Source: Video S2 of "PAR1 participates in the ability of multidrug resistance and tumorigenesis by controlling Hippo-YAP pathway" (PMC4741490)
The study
The authors use human gastric cancer cell lines to study the receptor PAR1, its agonist peptide TFLLR-NH2, Rho GTPase and Hippo-YAP signalling, and test drug resistance, tumour formation, cell shape, migration and invasion.

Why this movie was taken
It is one of six migration movies comparing treatments in two cell lines. If it is S2, it shows MKN45 cells stably expressing PAR1, pretreated for 5 h with C3 transferase (a Rho inhibitor), then incubated with TFLLR-NH2. Single greyscale transmitted-light panel; no fluorescent marker. The methods describe scratching a monolayer with a 200 µl pipette tip, with still images at 0 and 24 h, but do not clearly say whether the filmed cells were scratched. Frame interval, total duration and scale are not given; no clock is printed.

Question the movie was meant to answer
How do the cells move over time under this treatment, and does the cell-free area change?

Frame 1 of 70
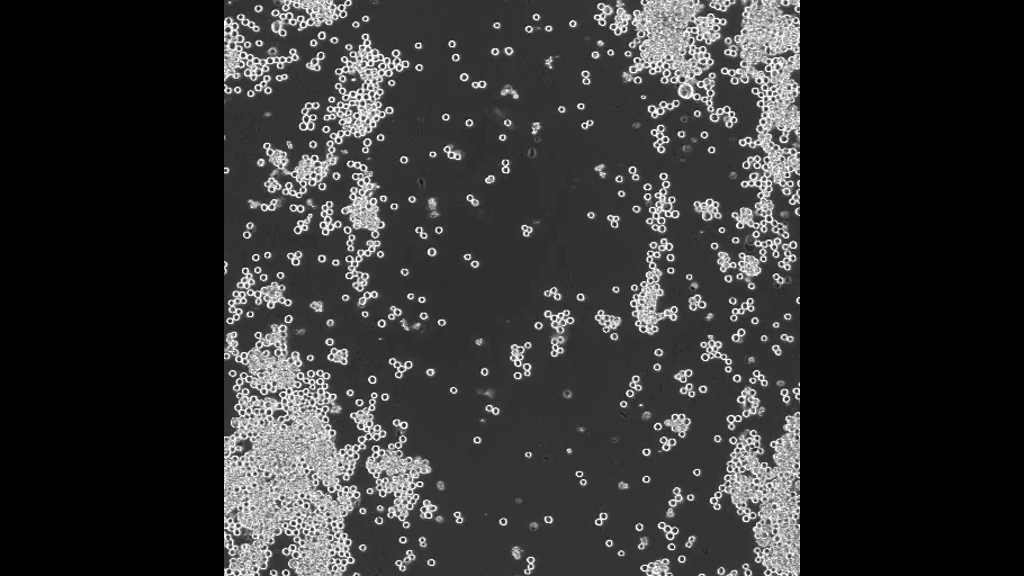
These are probably MKN45 cells, a poorly differentiated human gastric cancer line that grows as rounded, loosely attached cells and clumps, here engineered to carry PAR1. PAR1 is a G-protein-coupled receptor normally switched on when a protease such as thrombin cuts its outer end; TFLLR-NH2 mimics the exposed tethered ligand. In other cells, PAR1 signals through G12/13 to RhoA, which drives actomyosin contraction and restrains LATS kinases, letting YAP enter the nucleus. C3 transferase inactivates Rho by ADP-ribosylation, so if this is Video S2, it asks whether the agonist can still mobilise cells without Rho. If it is S3, the block lies at YAP itself.

At the start, nearly all cells are round and phase-bright, with no clear lamellipodia or elongated bodies, so they are barely spread on the substrate. That could reflect C3, but MKN45 cells are often round anyway. Cells pack into dense aggregates flanking a broad, sparsely populated corridor, probably a scratch, though its ragged borders and many stranded singles and small clusters mean it is not a clean wound. One much larger cell may be polyploid or swollen, and a few dim or granular bodies are probably dying cells. Movement cannot be judged yet.

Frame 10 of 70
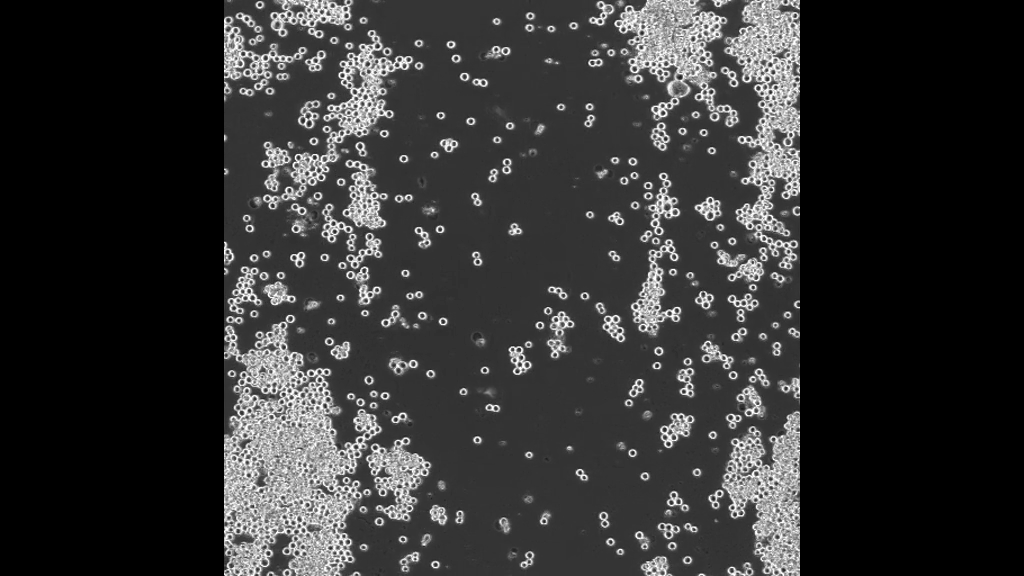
The cells shuffle locally without invading the open corridor. Most stay round and phase-bright, with no resolvable lamellipodia. Stranded singles and pairs shift by roughly a cell diameter or less, pairs pivot about each other, and small groups repack, while the flanking aggregates keep their outlines and the corridor stays about as wide. Neighbours move in different directions, so uniform drift does not explain it. Cell-cell adhesion, weak attachment or blebbing could drive such jostling. Efficient crawling would need protrusion, adhesion and traction, which fits a Rho block but does not prove one without the untreated comparison.

The giant cell beneath the upper aggregate steadily enlarges and becomes flatter-looking and more granular, losing its bright rim. This suggests swelling with failing volume control, though spreading is possible. Several granular bodies in and beside the corridor now carry smooth, dark bubbles, probably membrane blisters on cells undergoing necrosis or late apoptosis; whether treatment causes this is unknown.

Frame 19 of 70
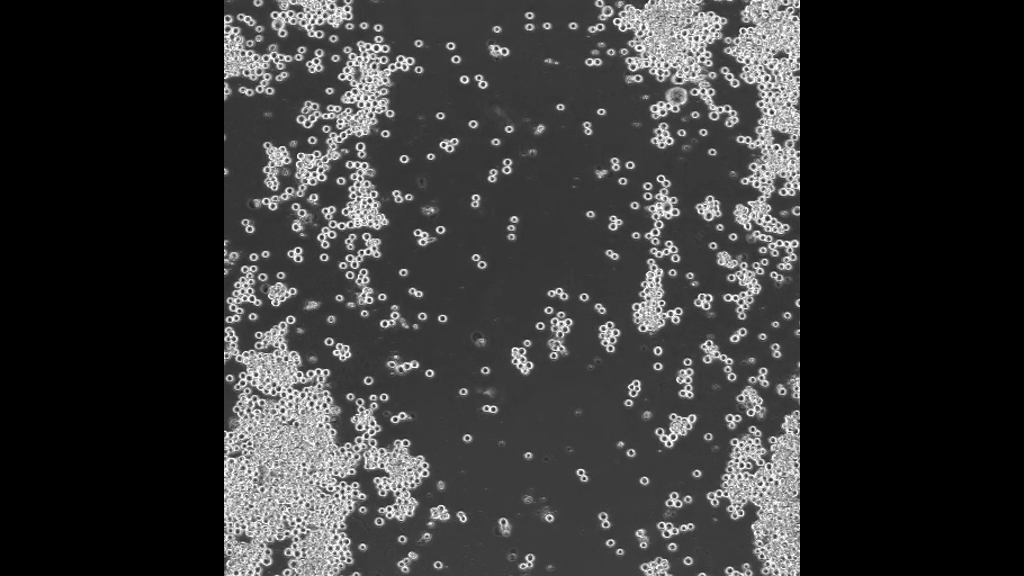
The cells keep exchanging neighbours but still do not invade the open corridor, which stays about as wide. Contacts are short-lived: near the corridor edge, separate cells line up as a trio, then regroup as a pair plus a single; higher up, another trio loses a member, which moves off by about a diameter. A compact trio in the corridor opens into a row. Weak adhesion plus random motility could explain this, with fluid agitation contributing. Meanwhile, small gaps inside the lower aggregate fill in, suggesting local crowding or cohesion rather than outward migration. One corridor cell may be elongating, but the rest remain round.

The giant cell becomes oval, then rounds up again without clear further growth, so the earlier swelling is not steadily progressive. Cortical tension or pressure from neighbours could reshape it; its coarser granularity leaves its health uncertain. Some dark blisters have faded from degenerating bodies, probably by collapsing or detaching, although focus could contribute; others persist.

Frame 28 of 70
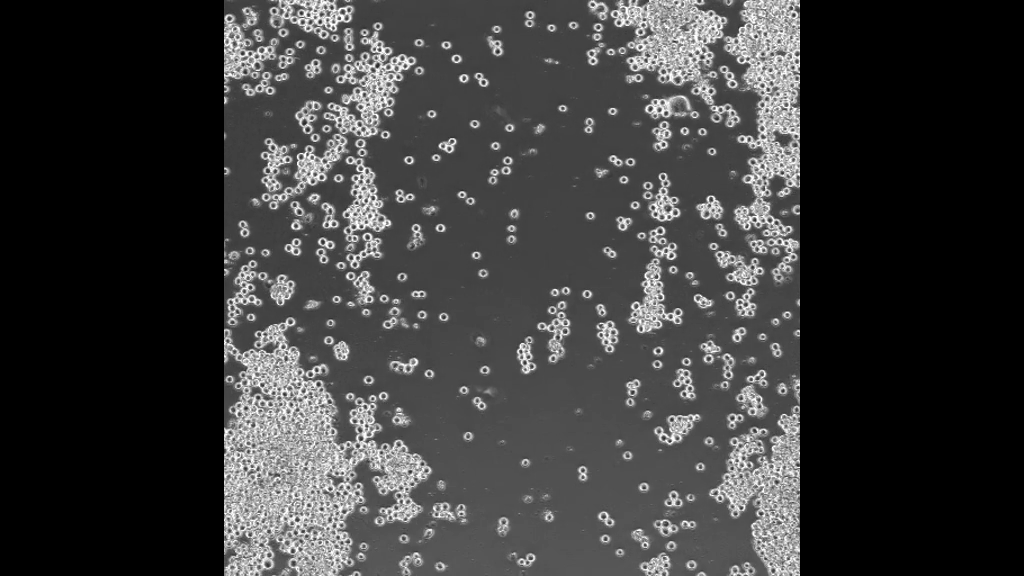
The cells continue to regroup locally, and the corridor remains open. A corridor pair separates, another moves by about a diameter and pivots, and a compact cluster stretches into a column while staying together. The upper strand fills gaps among cells already at its border, but this repacking does not become a sustained advance. Cells can evidently change contacts without coordinated crawling; whether blocked Rho-dependent traction or simply weak attachment limits them remains unresolved.

The corridor cell I thought might be elongating soon loses its extension and joins a compact, granular clump with a round cell on one side. This argues against lasting polarisation; the granularity could mean blebbing or early death, but overlapping cells could look similar.

The giant cell again becomes smoother and dome-shaped, with a bright rim, beside a small group. Such recovery weakens simple irreversible swelling and favours changing cortical tension or attachment. More dark blisters beside degenerating bodies have faded, consistent with collapse or detachment.

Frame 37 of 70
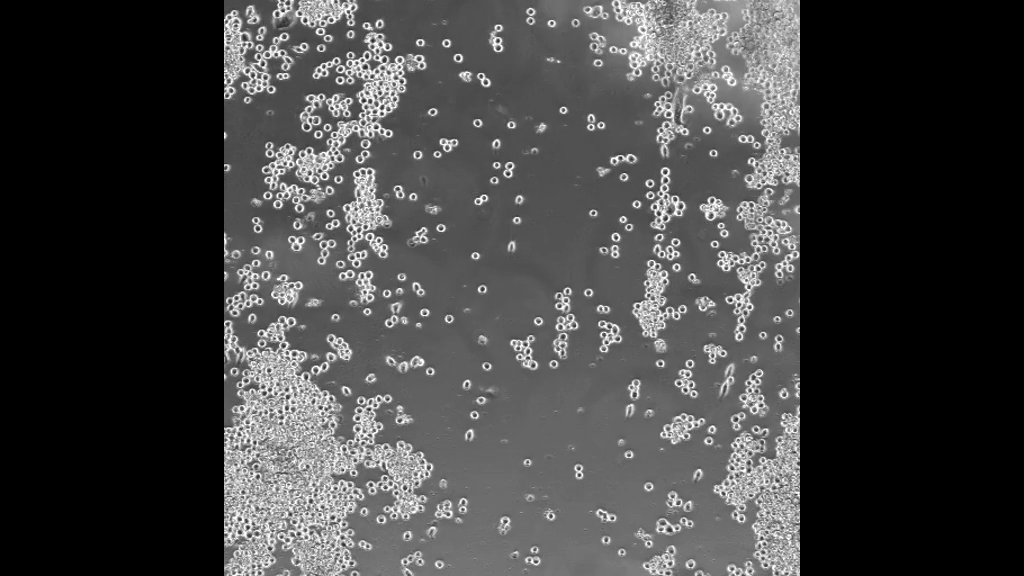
A minority of cells now polarise: scattered round cells stretch into ovals or spindles. Most align along the corridor rather than across it, including several stranded cells and a slender pair in the lower flank, so this shape change does not close the gap. Some soon round up again, suggesting brief gripping and release. The shared axis hints at guidance by scratch-made grooves or matrix tracks, though fluid shear could also align them. Stretching does not show that Rho is active: in monocytes on a flat surface, C3 causes very long trailing ends (PMC4848558).

Other cells die. One round cell stranded in the corridor turns irregular and then, within about two frames, becomes a cluster of small granular lobes beside an intact pair. That speed and shape suggest apoptotic blebbing. A similar granular clump forms at the tip of the upper strand, where a single-file chain of cells also parts.

The giant cell progressively narrows from a dome into a long spindle along the same axis. That favours a living, attached cell reshaping its cytoskeleton, and further weakens my earlier swelling explanation. A second oversized cell, in the opposite flank, flattens over the same interval, so the reshaping is not unique to one cell.

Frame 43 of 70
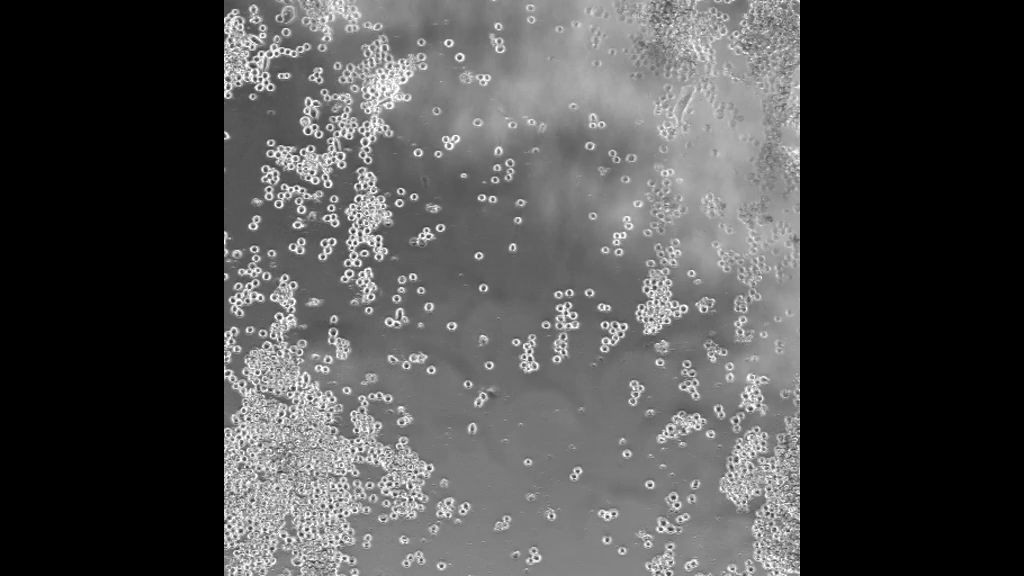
The corridor's recent elongation largely reverses: stranded cells along it and the slender pair in the lower flank round up without making net progress into the open space. This supports transient gripping and release over lasting polarisation. Reversal is not universal, because a few cells at the edge of the aggregate beyond the upper strand are now drawn into long, slender spindles. My idea of persistent guidance by grooves is weakened, though brief alignment remains possible. Contacts keep turning over: a trio in the corridor splits into a close pair plus a single, while nearby loose cells gather into a chain.

Some groups tighten. Part of the upper strand crowds together, although the advancing haze brightens it and probably exaggerates its density. A loose group in the lower flank becomes a more compact clump. Cell-cell adhesion and cortical tension could drive this, and residual actomyosin contraction need not be absent even if Rho is inhibited.

The lobed dying cell in the corridor swells into a single granular body, which suggests secondary loss of membrane integrity.

The giant cell stays elongated but broadens and tilts, so it is still reshaping. Fading rims across the hazy flank probably reflect lost phase contrast, not spreading or lysis.

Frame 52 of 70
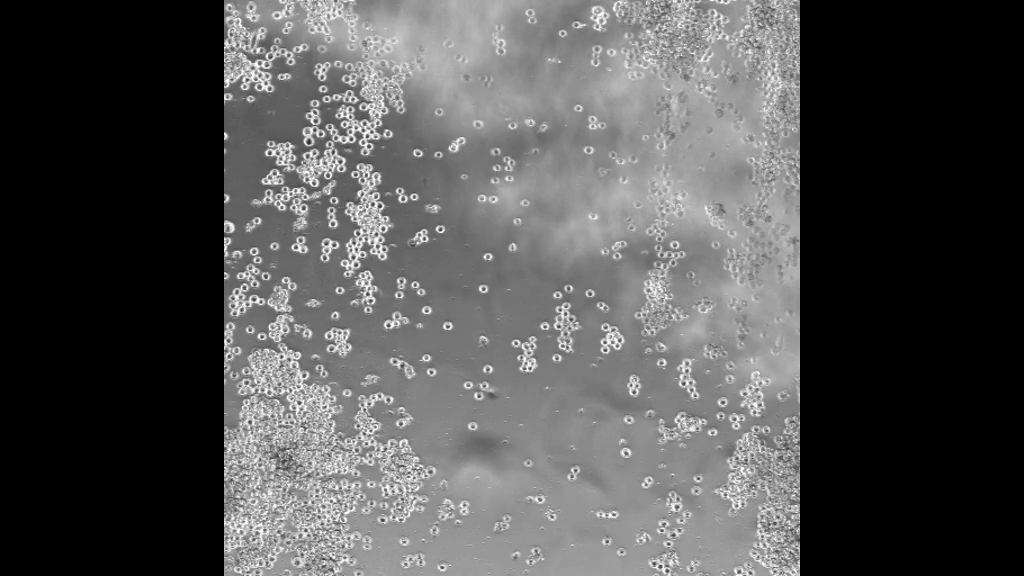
The aggregates both condense and loosen, while the cell-free corridor stays about as wide. Inside it, an open row draws into a clump, a loose column tightens and a trio crowds into an overlapping group. Beside the hazy flank, a loose cluster rounds into a dense ball. But the crowded part of the upper strand loosens early, and the compact clump in the lower flank regains a ragged edge. Weak, reversible cell-cell contacts fit this; cortical tension probably helps tighten groups.

Polarisation remains brief: one stranded corridor cell draws out into a pointed spindle, this time across the corridor, then rounds up almost in place, which further weakens guidance by a fixed track. Near the far aggregate the slender spindles shorten, but another slender pair forms there late. Cells can therefore extend, but most do not sustain the protrusion and traction needed to travel. That fits Rho inhibition, but poor attachment also explains it.

The giant cell retracts rather than disappears. Its long ends draw in early, first leaving a thin strand behind, and by mid-interval a faint compact oval sits in the same place beside its small neighbours. That outline stays there dimly through the haze to the end of the interval, so the cell has probably shortened by contraction or release of its ends, without detaching.

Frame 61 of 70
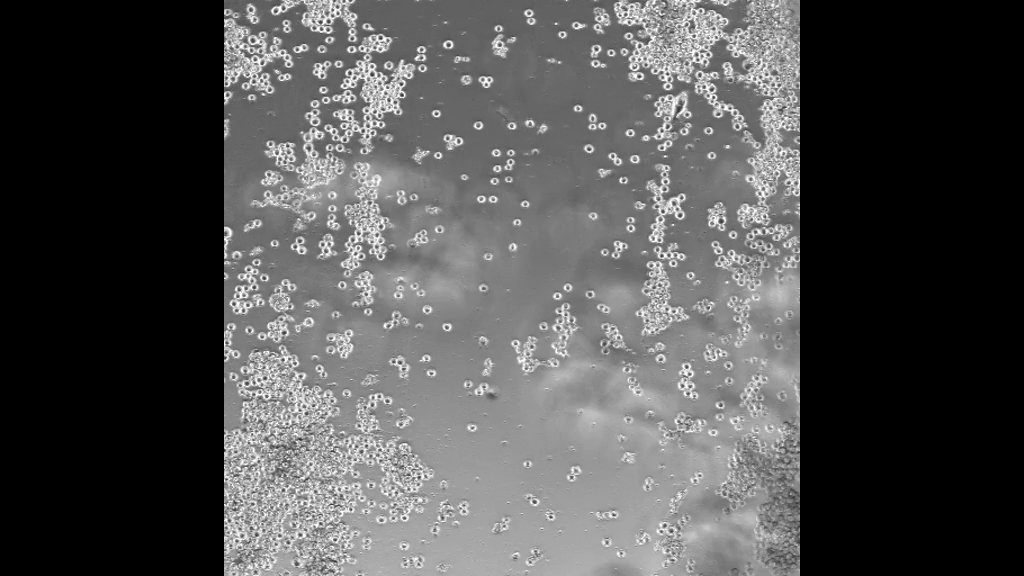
Several cells now die in and beside the lower end of the corridor. One intact, rounded single becomes a cluster of granular lobes within about two frames and never regains its rim. Another stranded corridor cell is replaced by irregular fragments, part of a short row turns granular, and a small group breaks into a ragged granular string. Abrupt lobing of round cells fits apoptotic blebbing. This may follow Rho or YAP loss, failing attachment or poor culture conditions; the movie cannot tell which.

Survivors jostle and regroup without migrating into the corridor. Stranded singles and pairs through its middle keep almost the same positions, so they lack directed travel. One compact corridor clump holds together for most of the interval, then opens into an arc toward its neighbour, so contacts remain reversible.

As the haze leaves the upper flank, cells there regain bright rims in place, supporting lost phase contrast rather than lysis or spreading. The giant cell, faintly visible throughout, draws out from its oval into a tapered spindle as its outline clears. It is therefore alive and able to extend again after retracting, while its round neighbours crowd alongside. It evidently forms adhesions and a shaped cytoskeleton that most cells here do not.

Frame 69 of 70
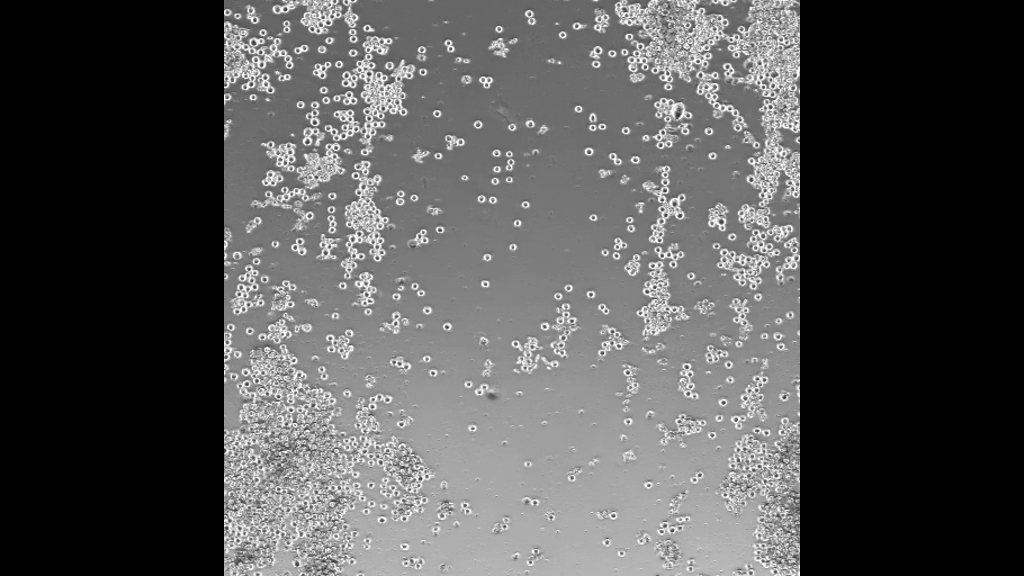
The cells finish without closing the corridor: stranded singles and small groups through its middle hold nearly the same positions, and neither flank advances. A compact granular clump appears between one frame and the next beside the strand below the giant cell, with no visible approach, then stays. It probably floated in and settled, so passive transport may explain more of the earlier regrouping than I allowed. Contacts still remodel locally, as the open arc in the corridor gathers back into a clump.

Dying continues near the lower end: one member of a stranded pair is lost, a cluster there stays a ball of granular bodies, and the cells that blebbed earlier never recover. As the last haze clears, most cells in the upper flank regain bright rims in place, so those had not lysed or spread; lower down, some come back granular, so loss there is real and not only optical.

The giant cell shortens again from its taper into a compact oval with a dark centre, still beside its small neighbours, so it has repeatedly extended and retracted without travelling.

Overall, the cells show local reshaping, weak contacts and some death without productive migration. That fits a block at Rho or YAP. In the study's agonist-only movie the gap also stays open, but a strand of cells pushes about five cell diameters into it; nothing comparable happens here. Poor attachment and declining health remain alternatives.

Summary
These probable PAR1-expressing MKN45 cells attach weakly to the substrate and reversibly to one another. PAR1 agonist would normally engage Rho and YAP; C3 would block Rho (S2), siRNA YAP1 (S3). File order favours S2. No time scale is given, so I use frame numbers.

At frame 1, round, barely spread cells form aggregates flanking a sparse corridor. Through frame 28 they shuffle, pivot and exchange neighbours over about a cell diameter, without invading. From about frame 30 a minority stretch, mostly along the corridor; by frame 43 most stranded ones have rounded up without net travel, though a few flank cells are still spindles. One corridor cell blebs apart around frames 34-36, and from about frame 53 several more do so near the lower end of the corridor. Clumps tighten and loosen throughout. One giant cell swells or spreads by frame 19, is a spindle by 37, retracts to an oval around 47, extends again by 59 and is a compact oval at 69.

Cells thus change shape and contacts, and some die, but they do not sustain the polarity and traction needed for migration.

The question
The cells move locally and without a common direction, and the cell-free area does not visibly close. Cell-occupied area is about 47% at frame 1 and 48% at frame 69, and isolated cells typically move only a fraction of a cell diameter over eight frames. Elongation does not become travel.

The descriptive answer is fairly clear, apart from haze hiding part of one flank. The treatment answer is partial. In the agonist-only movie (S1) the gap also stays open, but a strand of cells pushes about five diameters into it and occupied area rises from about 53% to 60%; here neither happens. That favours a block of collective outgrowth. But each condition is one field with a different starting density, single-cell tracking was much less complete in S1, and single-cell movement slows late in all three MKN45 movies, so late stillness is not specific to this treatment. Poor attachment, cell death or MKN45's rounded habit could contribute. Untreated cells, replicates and duration are needed.

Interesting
1. Scattered cells elongate along a shared axis from about frame 30 to 37, then mostly round up by 43. It starts before the dense haze arrives. Scratch grooves, matrix tracks, flow or a brief culture disturbance could cause this, but a later spindle lies across the corridor. I am confident of the shape change, not its cause. Test with unscratched dishes, controlled flow, temperature logging and live actin imaging.

2. Death is local and late. Beside the lower end of the corridor, recognisable intact round cells fall from about 30 near frame 50 to about 12 at the end, while the corridor's other half keeps about 30. Haze and shading affect the count, but several cells can be followed from round to granular. Loss of Rho or YAP survival signals, poor attachment or a local medium problem could cause it. Test with caspase and membrane-integrity dyes in all conditions.

3. The giant cell extends and retracts at least twice in place, and a second oversized cell flattens near frame 37. They may be polyploid cells with stronger adhesion, or stressed cells. The giant cell stays traceable, faintly, through the haze, so I am fairly sure of its identity. Test with DNA and membrane labels and YAP localisation.

